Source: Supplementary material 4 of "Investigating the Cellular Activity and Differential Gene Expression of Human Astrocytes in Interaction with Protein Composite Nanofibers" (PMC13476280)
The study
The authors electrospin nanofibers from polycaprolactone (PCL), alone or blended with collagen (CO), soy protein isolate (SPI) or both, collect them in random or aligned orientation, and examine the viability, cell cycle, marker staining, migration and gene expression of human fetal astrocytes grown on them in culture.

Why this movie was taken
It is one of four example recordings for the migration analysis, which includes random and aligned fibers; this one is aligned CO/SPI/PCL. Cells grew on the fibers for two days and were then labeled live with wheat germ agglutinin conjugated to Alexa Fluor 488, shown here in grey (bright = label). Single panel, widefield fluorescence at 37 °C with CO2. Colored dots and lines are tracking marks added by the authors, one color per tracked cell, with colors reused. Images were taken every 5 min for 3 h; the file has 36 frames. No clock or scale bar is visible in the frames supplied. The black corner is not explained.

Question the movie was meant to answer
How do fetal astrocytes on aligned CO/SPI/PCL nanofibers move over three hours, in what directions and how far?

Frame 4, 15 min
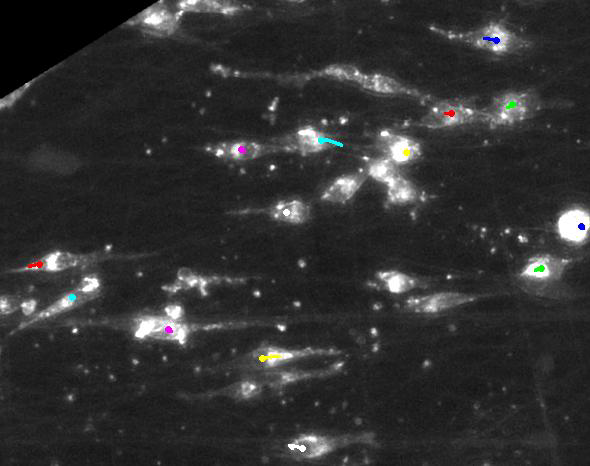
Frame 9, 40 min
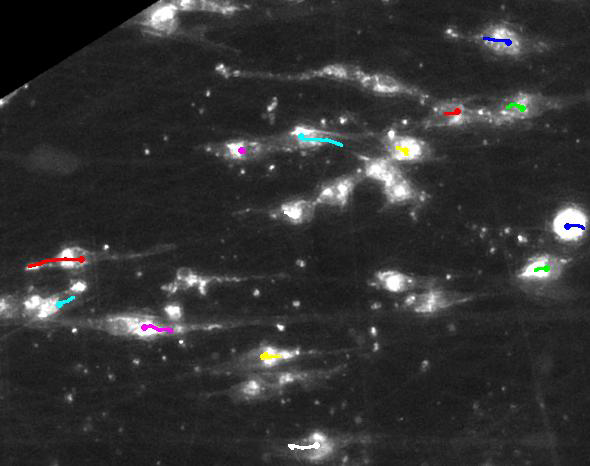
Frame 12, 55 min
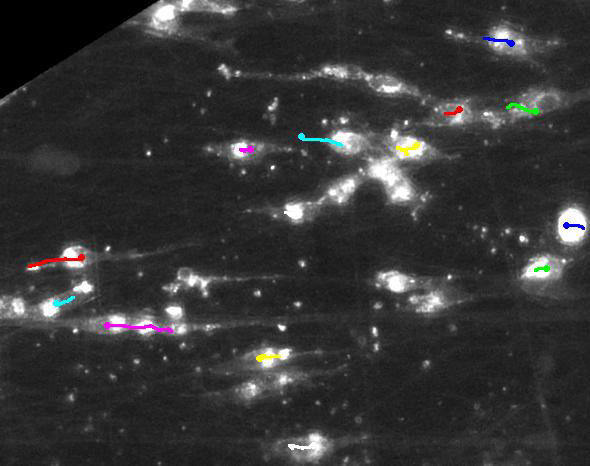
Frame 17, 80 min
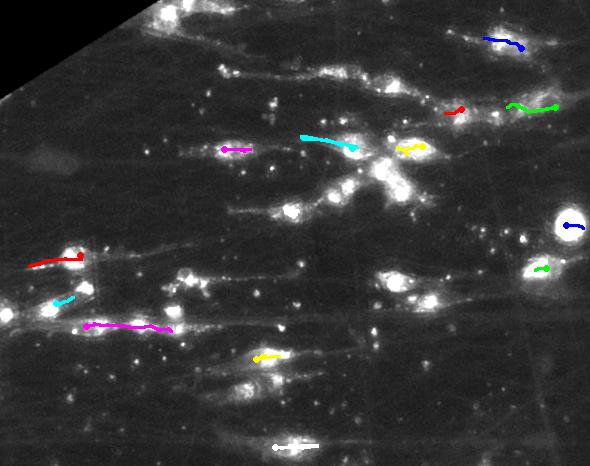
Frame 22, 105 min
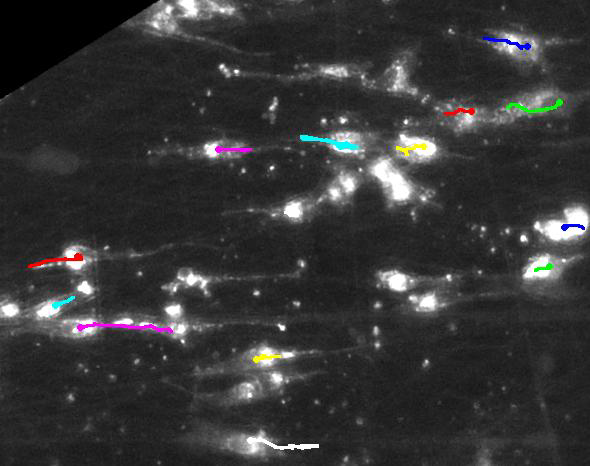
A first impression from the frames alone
An astrocyte stops at nearly the same place on two separate trips, although the neighbor it first stopped beside has since moved away. Seen: the cell stalls by about 20-40 min, returns at 55 min, leaves again from about 130 min and stalls near the same position by 155-175 min. During the second stall, the next neighbor lies clearly farther along the lane. Inference: contact with that neighbor cannot be the whole explanation of the first stall. A fixed feature (local fiber defect, adhesive patch, its own earlier deposit) or a tether of limited length to the group could set the limit. The near-perfect retracing fits following one fiber or a self-laid trail.

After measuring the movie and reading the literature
Astrocyte stops twice near the same spot
One crawling astrocyte halted at nearly the same place on two of its three outward trips; its neighbor's body had moved off by the second, but thin processes still linked the two cells, so contact is not ruled out and chance is not either.

What causes the stop cannot be tested here: fibers were not imaged, all cells carry one label and nothing was perturbed. What can be tested is whether the stops coincide and whether the neighbor is still linked.

One astrocyte shuttles along a lane between a cluster on its right and a neighbor on its left. Measured from the body, its two long leftward trips end at x 307.5 (20-45 min) and 302.4 (150-175 min), about one seventh of a body length apart. Drift is at most 0.55 px. A middle trip that the first reader missed turned at x 338, about 30 px short. So 2 of 3 trips share the place, and at the end the cell is already drifting back.

The first reader argued that contact with the neighbor cannot be the whole explanation because the neighbor had moved. Its body had: the gap grew from 15-21 to 38-70 px. Its trailing process had not: a thin beaded strand reaches x 285-303 from the first frame and remains, thinning, until about 135 min. In a window clear of both bodies the signal is 42-56 during the first stall, 22-29 before the second trip, and 46-65 from 145 min, when fine branches from the cell meet the strand; control strips stay at 0-7. Contact between bodies is therefore not needed, but contact through processes is not excluded.

Three results weaken contact as the cause. The window was already at 39-40 before the first stall and stayed at 40-47 just after the cell left. On the second trip the cell was slowing from 130 min, before the link strengthened at 145. And another cell in the same movie turns and later halts with no cell seen ahead. Resampling the cell's own steps gives so close a match in 14-24% of paths with two such trips. I put contact at about 38% and self-paced reversal at about 32%.

Cells on lines are known to turn at their footprint's edge (PMC8257581); here each extreme passes the last by a few pixels, but the middle trip turned inside explored ground. A tether to the cluster is weak: strands on that side are fainter in the second stall. A fiber defect cannot be checked.

No other cell was seen to repeat this in three further movies, though none made two long same-way trips. The paper's migration text gives speeds and distances; its supplement is gene tables; its figures could not be opened. Reversal on contact along a line is known (PMC3773336). This is an ordinary behavior seen in one cell.

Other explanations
1. Self-paced reversal, with the match by chance (about 32%). Block-resampling the cell's own steps gives turning points within 6 px in 14-15% of simulated paths with two such trips, 21-24% if confined. For: the early middle turn, slowing before the link, and the bottom cell that turns and halts alone.
2. Edge of its own earlier footprint (about 15%). For: extremes grow by a few px (306 to 300 left; about 355 to 360 right). Against: the middle trip turned inside explored ground; two prior days on the fibers are unknown; the spot at x 303 was there before the cell came.
3. Fixed fiber defect or adhesive patch (about 9%). For: stationary spot and process end. Against: paths 5 px apart across the lane, the neighbor's process crosses the place, 1 of 3 trips stopped short. Not testable without a fiber image.
4. Tether of limited length to the cluster (about 5%). For: strands on that side in the first stall and a 30 px return in one interval. Against: median signal there is 38-61 at 20-50 min but 22-39 at 150-175 min, and no second recoil by the end.
5. Overlay, drift or focus (about 1%): excluded by body measurement.

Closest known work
Nearest: PMC8257581 (opened in passages). Isolated MDCK cells on fibronectin lines oscillate and reverse at the edge of their own footprint, extending the range a little each time. Same: one-dimensional shuttling with turns near a previous extreme. Different: epithelial, 48-96 h, no neighbors, many cells, conditioned-substrate tests.
PMC3773336 (opened in passages): neural crest cells on lines turn back on contact. Same: contact on one axis. Different: designed collisions, not repeated contact through a remaining process.
PMC5161303 (abstract only): model of collisions on lines. PMC7743993 (abstract only): aligned nanofibers guide migration.
Left as new: only that one astrocyte on nanofibers shows such turns, beside a neighbor's lingering process.

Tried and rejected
- Overlay dots as positions: they lag, and the dot finder fails on retraced lines.
- Watershed outlines: cut the body in several frames.
- Weakest-link bridge measure: 36-43 at 15-50 min, 3-8 at 55-75 and 9-28 at 145-175, but its gap length varied and in the first two hours shifted control lanes with debris gave similar or higher values.
- First fixed window, x 250-280: overlapped the neighbor's body early and the cell's front late, and its lower control held debris; replaced by x 264-276.
- Spot at x 303 as a deposit of this trip: present at frame 1.
- Near-perfect retracing: the second path lies about 5 px lower.
- Bottom cell's centroid: biased by its white overlay line, so only kymograph and frames used.

